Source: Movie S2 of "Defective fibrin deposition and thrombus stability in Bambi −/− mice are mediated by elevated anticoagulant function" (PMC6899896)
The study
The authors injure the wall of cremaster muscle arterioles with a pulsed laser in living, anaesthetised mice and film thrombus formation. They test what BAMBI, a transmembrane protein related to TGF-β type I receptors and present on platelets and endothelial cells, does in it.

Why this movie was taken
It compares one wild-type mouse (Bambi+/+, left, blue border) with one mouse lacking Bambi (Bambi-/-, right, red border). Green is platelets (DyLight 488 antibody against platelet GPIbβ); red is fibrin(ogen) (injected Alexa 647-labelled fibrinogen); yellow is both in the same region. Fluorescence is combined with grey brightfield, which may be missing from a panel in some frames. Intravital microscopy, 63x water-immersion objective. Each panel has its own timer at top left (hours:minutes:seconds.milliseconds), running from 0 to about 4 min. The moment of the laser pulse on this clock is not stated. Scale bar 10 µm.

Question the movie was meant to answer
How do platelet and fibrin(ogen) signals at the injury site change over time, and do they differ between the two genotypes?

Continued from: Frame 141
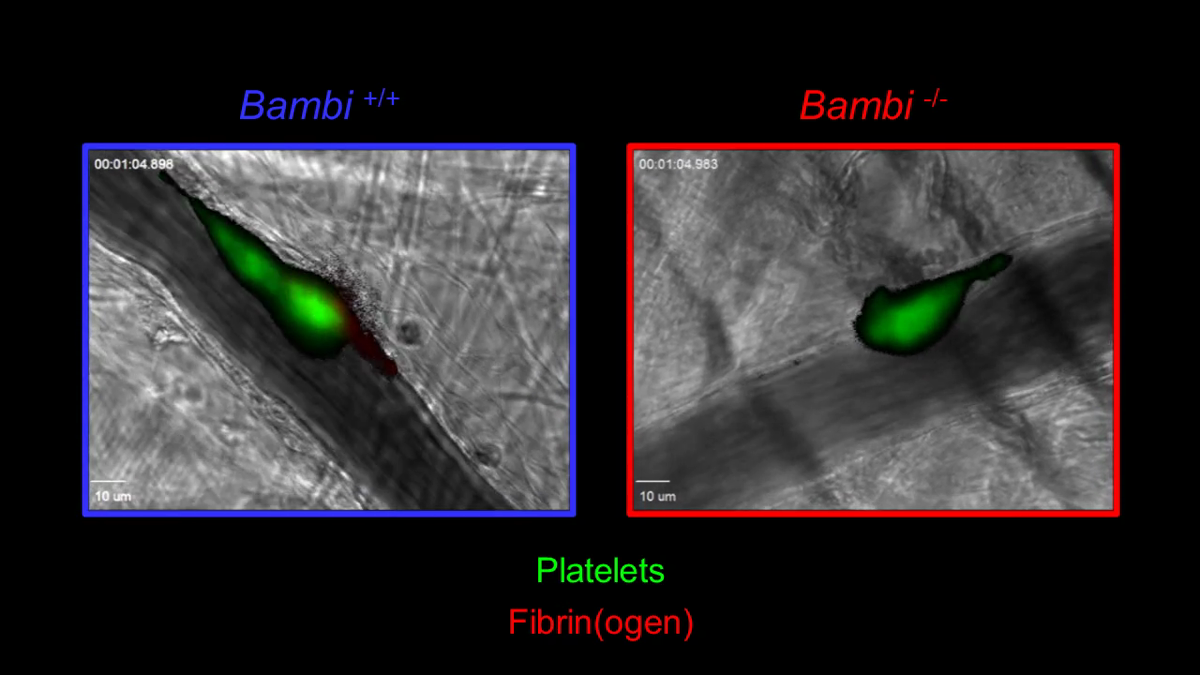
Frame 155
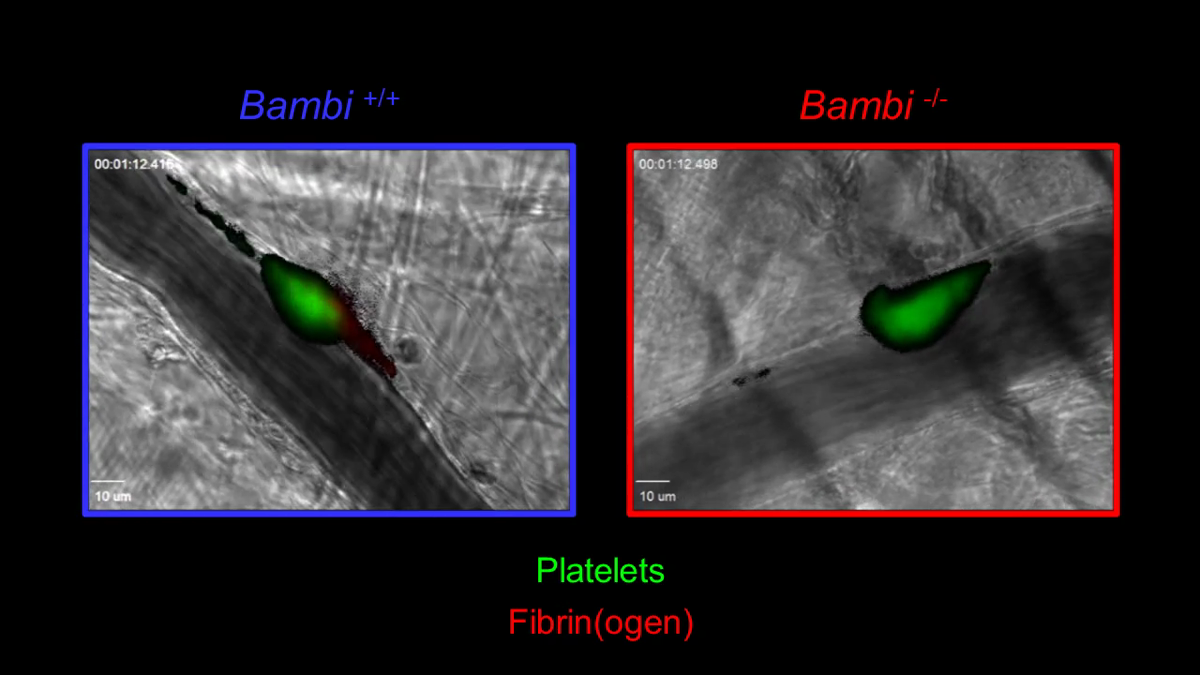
Wild-type platelets finish the deep shedding cycle and settle into a compact remnant. The downstream lobe collapses to a thin thread along the wall by 66.3 s and is disconnected by 67.7 s, probably carried off by flow. A faint wall-side strand remains and breaks into beads by 72.4 s. For about five seconds the teardrop-shaped core beside the injury then changes little. Probably mostly the better-bonded platelets are left, presenting less area to drag. Fibrin(ogen) stays at that base, spreading no further, so local thrombin activity or fibrin could help hold it, but neither is shown.

Knockout platelets also shed: their tail lengthens until 69.6 s and is lost by 71 s, while the main mass persists. A tiny clump farther along the wall darkens, then splits into flecks, suggesting weak adhesion. Wild-type loss has now erased its size advantage, although its core remains brighter. Fibrin(ogen) is still undetected in the knockout about 50 s after first platelets, making fibrin(ogen) the clearer contrast in this pair.

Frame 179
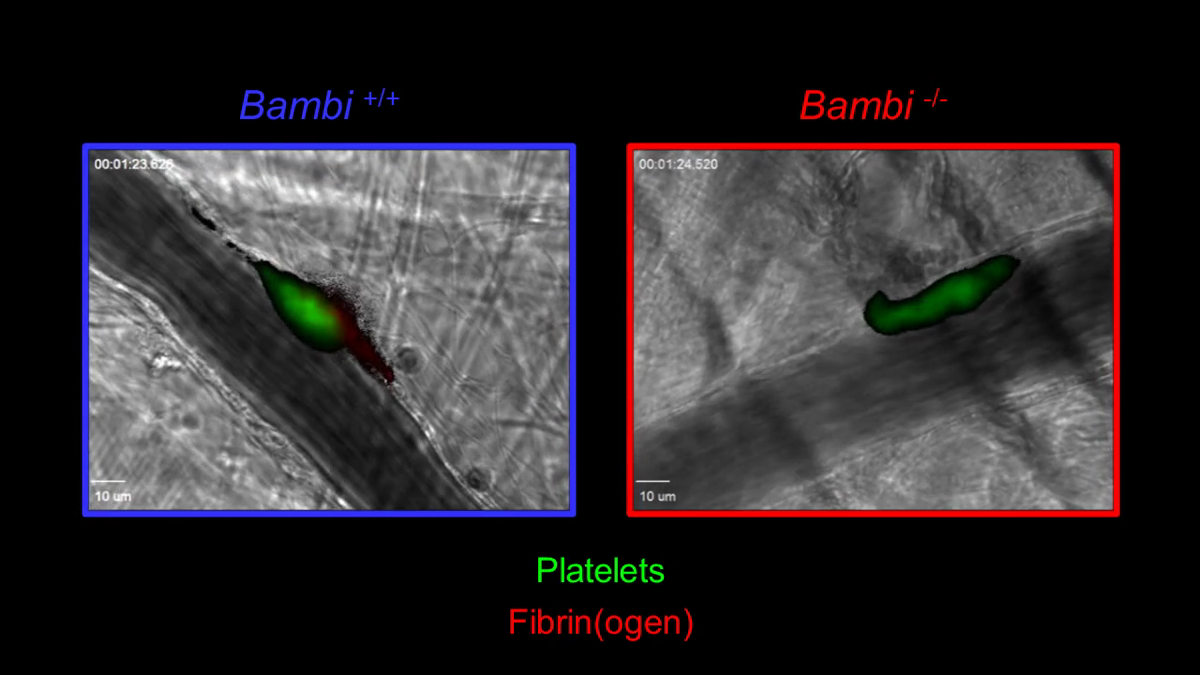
Knockout platelets are now losing the luminal part of their thrombus, while the wild-type core holds. The knockout clump still bulges into the lumen at 75.4 s, but is slimmer by 78.7 s and by 84.5 s lies as a longer, flatter, dimmer strip along the wall. Drag probably removes loosely linked platelets and pulls others along the wall, although slight defocus may add to the dimming. This reverses my 65 s view that the knockout clump was the steadier one. Fibrin(ogen) remains undetected about 61 s after first platelets.

Wild-type platelets keep adding and losing a faint tail: it joins the core at 75.2 s, breaks up by 78 s, re-forms as a long strand by 80.8 s and is down to fragments by 83.6 s. The core beside the injury changes little, and fibrin(ogen) stays at its base without spreading. That pairing fits fibrin helping to anchor platelets, but stronger injury or platelet activation could also explain it.

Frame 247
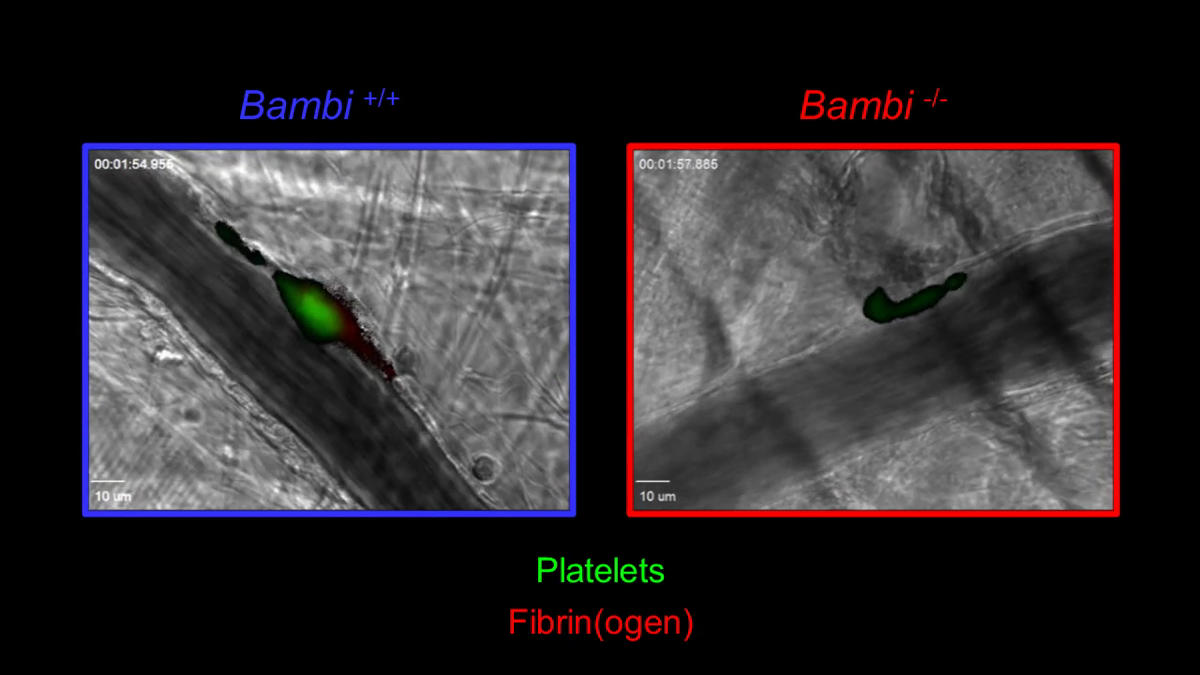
Knockout platelets lose most of their thrombus in a single break, while the wild-type core holds. The strip lengthens along the wall by 89 s, narrows to a thread beside the injury by 94 s and by 95.3 s has separated into a small attached clump and a long lobe carrying most of the GPIbβ signal. By 96.7 s the lobe is gone, almost certainly as an embolus, and about 70% of the displayed platelet signal goes with it. The flattening I described at 84 s was therefore probably largely drag stretching the thrombus before it broke. The remnant regrows only a short tail and dims, so recruitment seems weak. Fibrin(ogen) is still undetected about 95 s after first platelets.

Wild-type platelets shed only at their downstream end: a strand joined to the core at 93 s thins by 99 s, a separate wall clump enlarges by 109 s, then shrinks by 115 s. The core slims slightly but stays bright, with fibrin(ogen) at its base. This strengthens the link between fibrin(ogen) and retention, though a different injury or weaker platelet activation in the knockout could explain both.

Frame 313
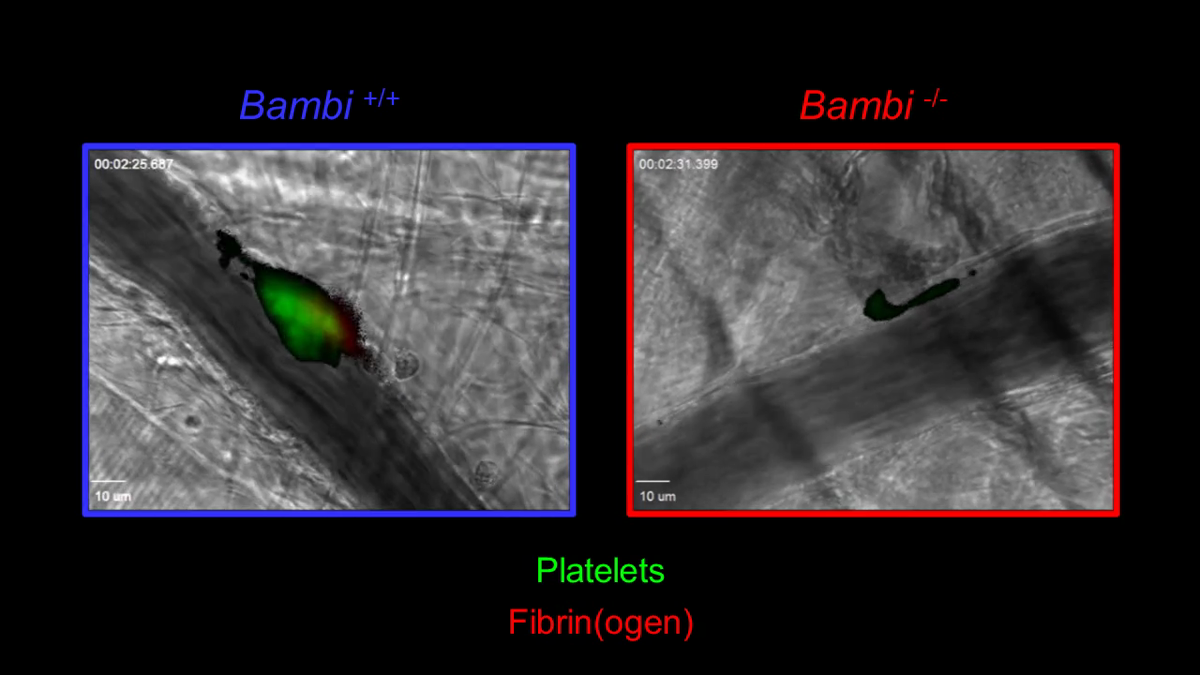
Wild-type platelets enter a second growth phase about two minutes after first capture. The core changes little until 125 s, then bulges into the lumen by 130 s and keeps broadening through 146 s, with GPIbβ signal bright across most of it. Recruitment now exceeds shedding, so the compact remnant I described at 72 s was a pause, not an endpoint. Renewed thrombin or ADP activity could drive this, but neither is visible. The downstream strand joins the core, separates, reconnects by 140 s and fragments again, so that end remains weakly held.

Fibrin(ogen) overlaps more of the wall-side platelets, probably through deposition among them, although overlap in depth could contribute. Its thin extension along the wall shortens as focus shifts, so I would not infer fibrin breakdown.

Knockout platelets do not rebound: their dim remnant thins slightly, and a clump elsewhere on the wall appears at 139 s and is nearly gone by 147 s. Fibrin(ogen) remains undetected about 128 s after first platelets, so recruitment and fibrin(ogen) accumulation now diverge together in this pair.

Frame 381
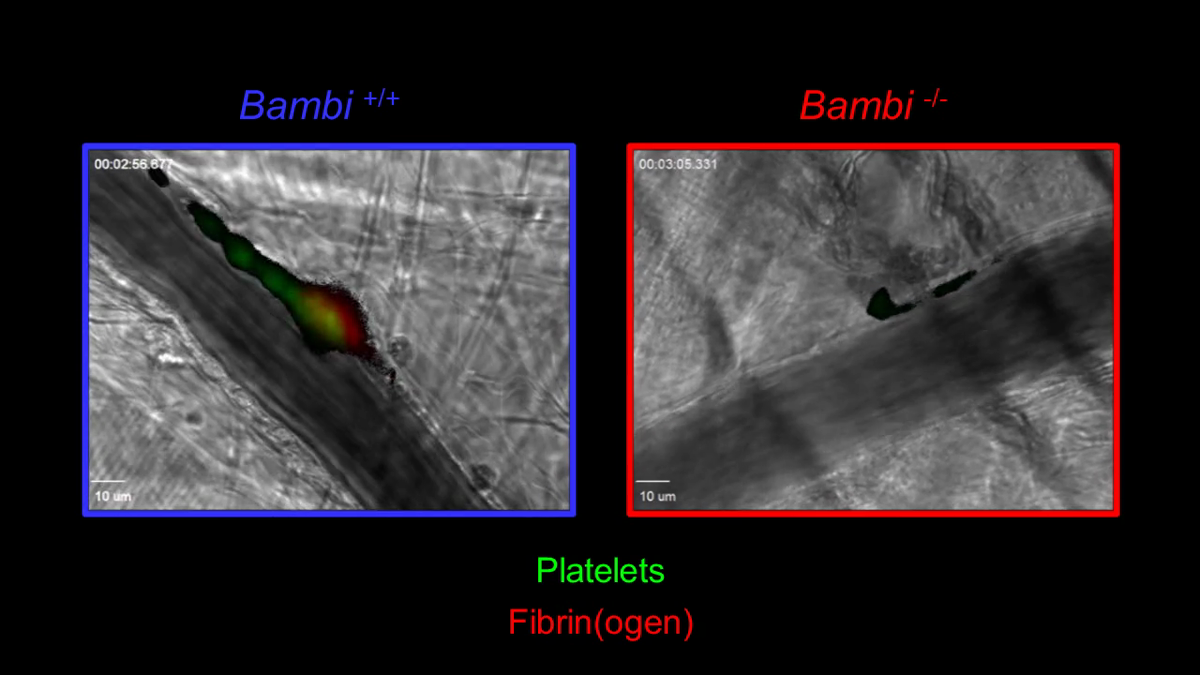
Fibrin(ogen) starts a sustained rise at the wild-type injury while platelets lose the mass gained in their second growth phase. The fibrin(ogen) signal, nearly level for two minutes, climbs from about 150 s and has almost doubled by 177 s, growing brighter and covering more of the retained core. Continued deposition is the likely cause, presumably from thrombin still active at the wall, because loss of overlying platelets would not raise the fibrin(ogen) signal this much.

The luminal platelet bulge persists at 150 s, but by 156 s the thrombus is a smaller teardrop with a tapering tail, and by 167 s a compact oval. Drag probably stripped the newest, weakly bonded platelets, although refocusing may contribute to the dimmer GPIbβ signal. Recruitment continues downstream: wall-side beads enlarge by 171 s and by 177 s form a long chain joined to the core, probably from both captured platelets and material pulled off it. The chain lacks fibrin(ogen), so fibrin again marks the retained part, which fits local anchorage without proving it.

Knockout platelets barely rebuild: the remnant separates into two dim pieces by 179 s, while tiny clumps elsewhere come and go. Fibrin(ogen) remains undetected about 162 s after first platelets.

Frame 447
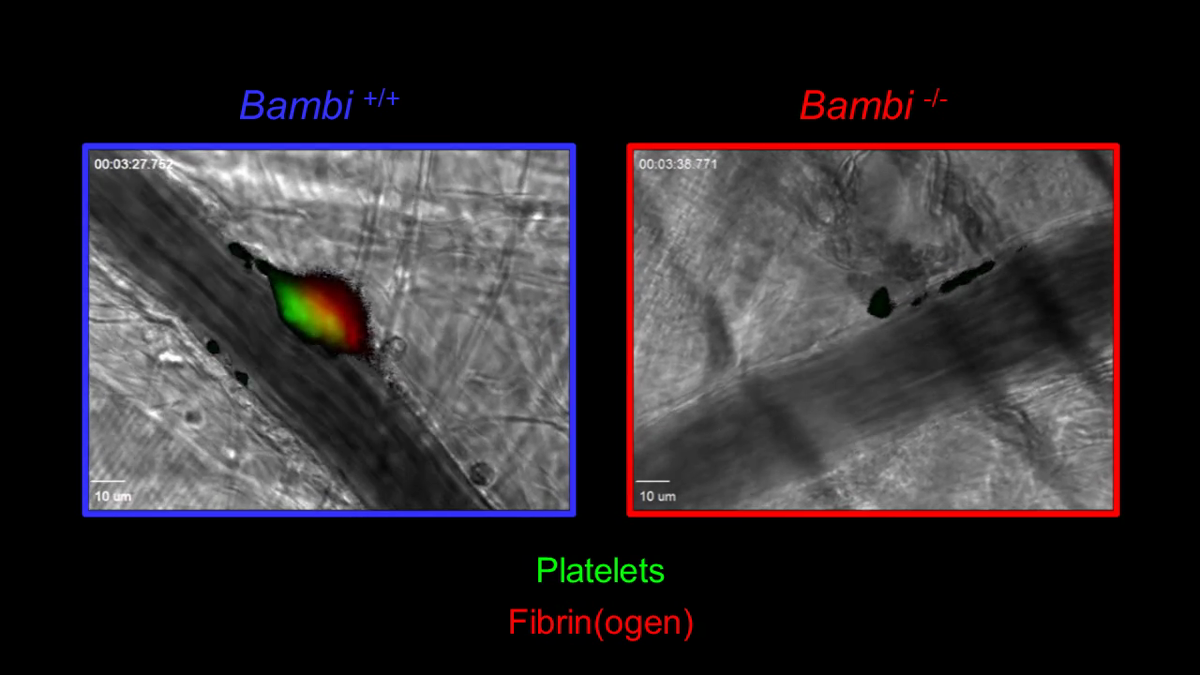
Fibrin(ogen) accumulates fast in the wild-type core, its signal about doubling again between 177 and 208 s as its area grows by half, and by about 200 s it overlaps nearly all the retained platelets. Thrombin is therefore probably still acting at the injury, and the fibrin(ogen) now reaches well into the platelet mass.

Platelets shed their fibrin(ogen)-poor chain, then start a third growth phase. The chain splits by 182 s, shrinks to a tapered tail by 192 s, and leaves only specks by 202 s. The core stays in place throughout, again linking fibrin(ogen) with retention but not proving anchorage. From about 200 to 208 s, GPIbβ signal brightens sharply along the core's luminal, downstream side, where fibrin(ogen) is weakest. This suggests fresh recruitment onto the older, mixed core, probably driven by local thrombin or ADP.

Platelets also gather briefly on the opposite wall: one clump comes and goes around 190 s, and another appears by 198 s, enlarges by 201 s and is reduced to two small bits by 208 s. Activated platelets or agonists from the thrombus may seed them, but the adhesion is weak.

Knockout platelets change little, remaining as dim wall-side pieces with small beads between them. Fibrin(ogen) is still undetected about 195 s after first platelets, so delay alone looks a less likely explanation.

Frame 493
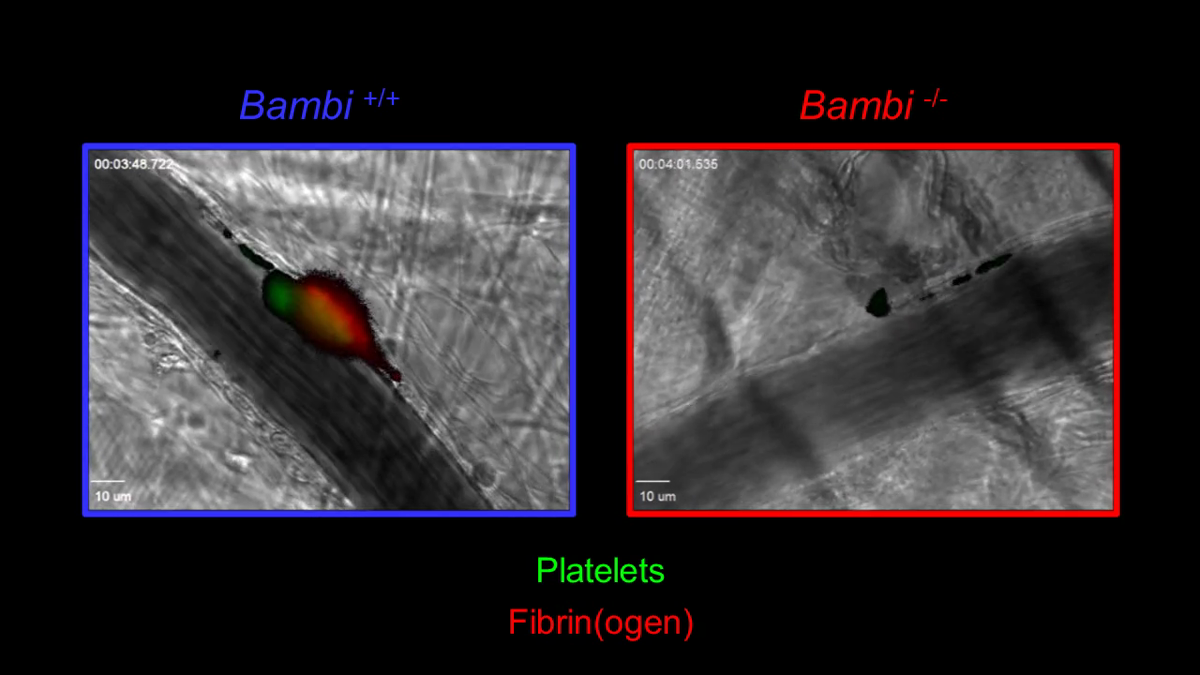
Wild-type platelets are losing their third growth phase while the fibrin(ogen)-rich core stays in place. GPIbβ signal remains strong along the luminal, downstream side through about 218 s, then fades as that side tapers, with more than half of the displayed platelet signal gone by 229 s. At 226 s a rounded platelet lobe hangs downstream on a narrow neck, and 1.4 s later most of it is gone, probably as another embolus. By 229 s a new waist sets off a smaller, dim lobe, still attached, with a strand along the wall beyond it. Shear is probably stripping the fibrin(ogen)-poor platelets again. Fibrin(ogen) rises a little further until about 222 s, then ends near its 208 s level, so it now dominates the core mainly because platelets have left. The opposite-wall clumps shrink to specks, confirming weak adhesion.

Knockout platelets remain as dim pieces that split and rejoin; a clump farther along the same wall appears at 226 s and is gone by 242 s. Platelets can still attach, but little is retained. Fibrin(ogen) remains undetected about 218 s after first platelets. Over this recording, lasting platelet retention and fibrin(ogen) differ together, but one vessel per genotype cannot separate BAMBI loss from unequal injury.

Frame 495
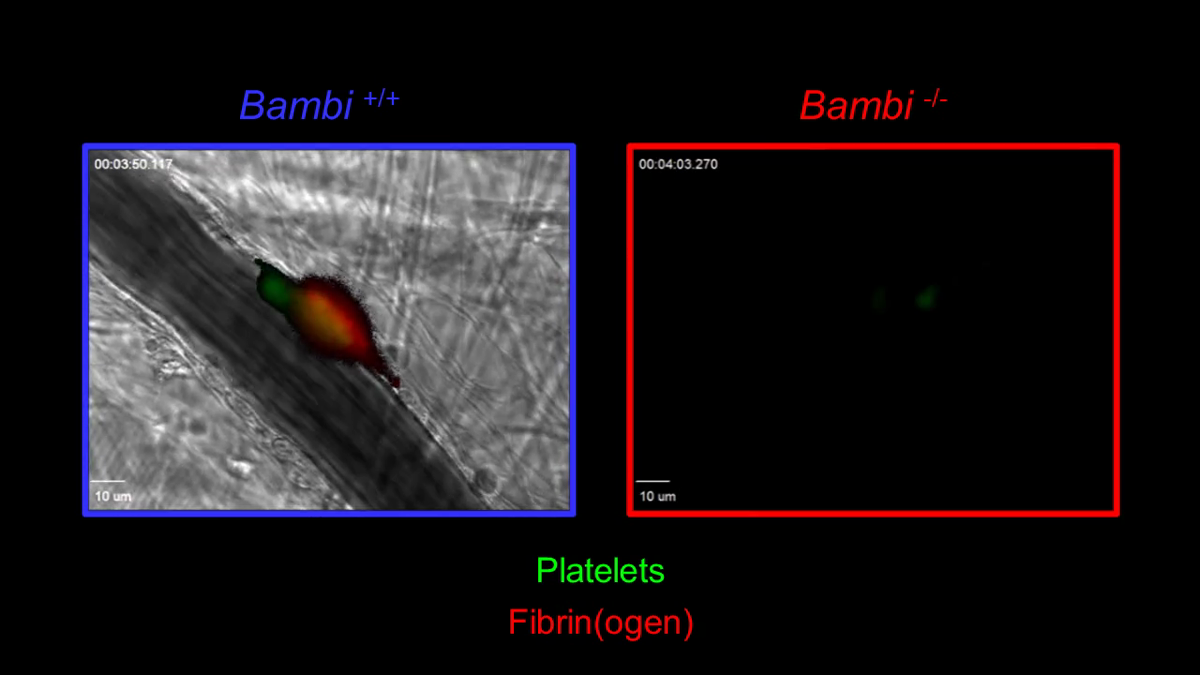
Wild-type platelets lose more of their downstream end while the fibrin(ogen)-rich core stays in place. Within 1.4 s the strand along the wall is gone and the dim lobe has drawn out to a short, pointed tip. The lobe is still attached, so drag has probably swept away the strand or pulled part of it against the lobe. The last opposite-wall speck is no longer visible. The core keeps its shape and its fibrin(ogen), again linking fibrin(ogen) with retention without proving anchorage.

Knockout platelets persist as two weak GPIbβ patches. The brighter one lies between the earlier pieces, where only flecks were displayed 1.7 s before, suggesting local capture or movement of loosely held platelets. Brightfield is missing here, so I cannot place them against the wall or call this vessel change. Fibrin(ogen) remains undetected about 220 s after first platelets even without the grey background, making masking by brightfield an unlikely explanation, though signal below the display range remains possible.

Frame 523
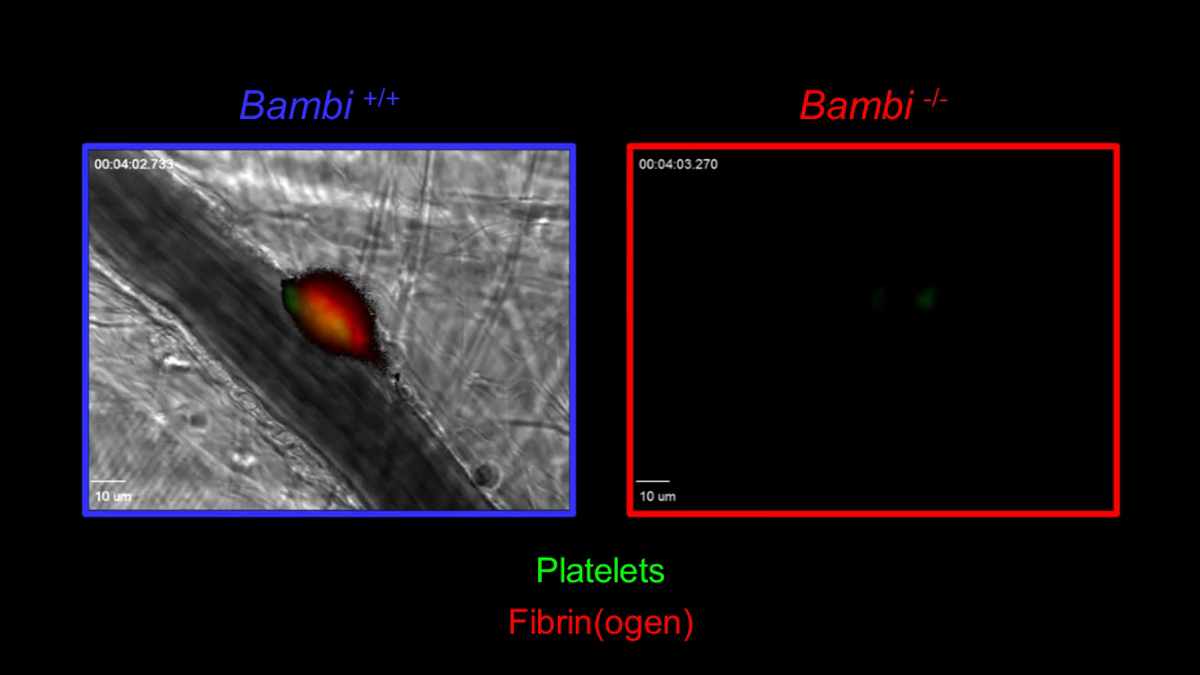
Wild-type platelets lose their weakly held downstream lobe, leaving a compact, fibrin(ogen)-rich thrombus at the injury. The lobe is gone by 231.5 s, probably swept off by flow, with only specks left along the wall. A separate platelet clump lies farther downstream at 233–234 s and is gone 1.4 s later, while a speck on the opposite wall enlarges and disappears by 238 s. Platelets can thus still attach, but bonds away from the core rarely last. On the core itself, a small fibrin(ogen)-poor platelet cap is visible from 234 s and persists, probably a little new recruitment or platelets left from the lobe.

Fibrin(ogen) keeps building up within the core: its signal rises by about a third over these 13 s while its area grows only slightly. Deposition is therefore probably still under way nearly four minutes after the pulse, so this thrombus has not reached a final state. Retention again follows fibrin(ogen), though tighter platelet packing near the injury could explain it too.

The knockout recording has ended: its timer is stopped, so its unchanged patches are not evidence of stability. This pair therefore ends with lasting platelet and fibrin(ogen) accumulation only in wild type, unequal injury still unexcluded.

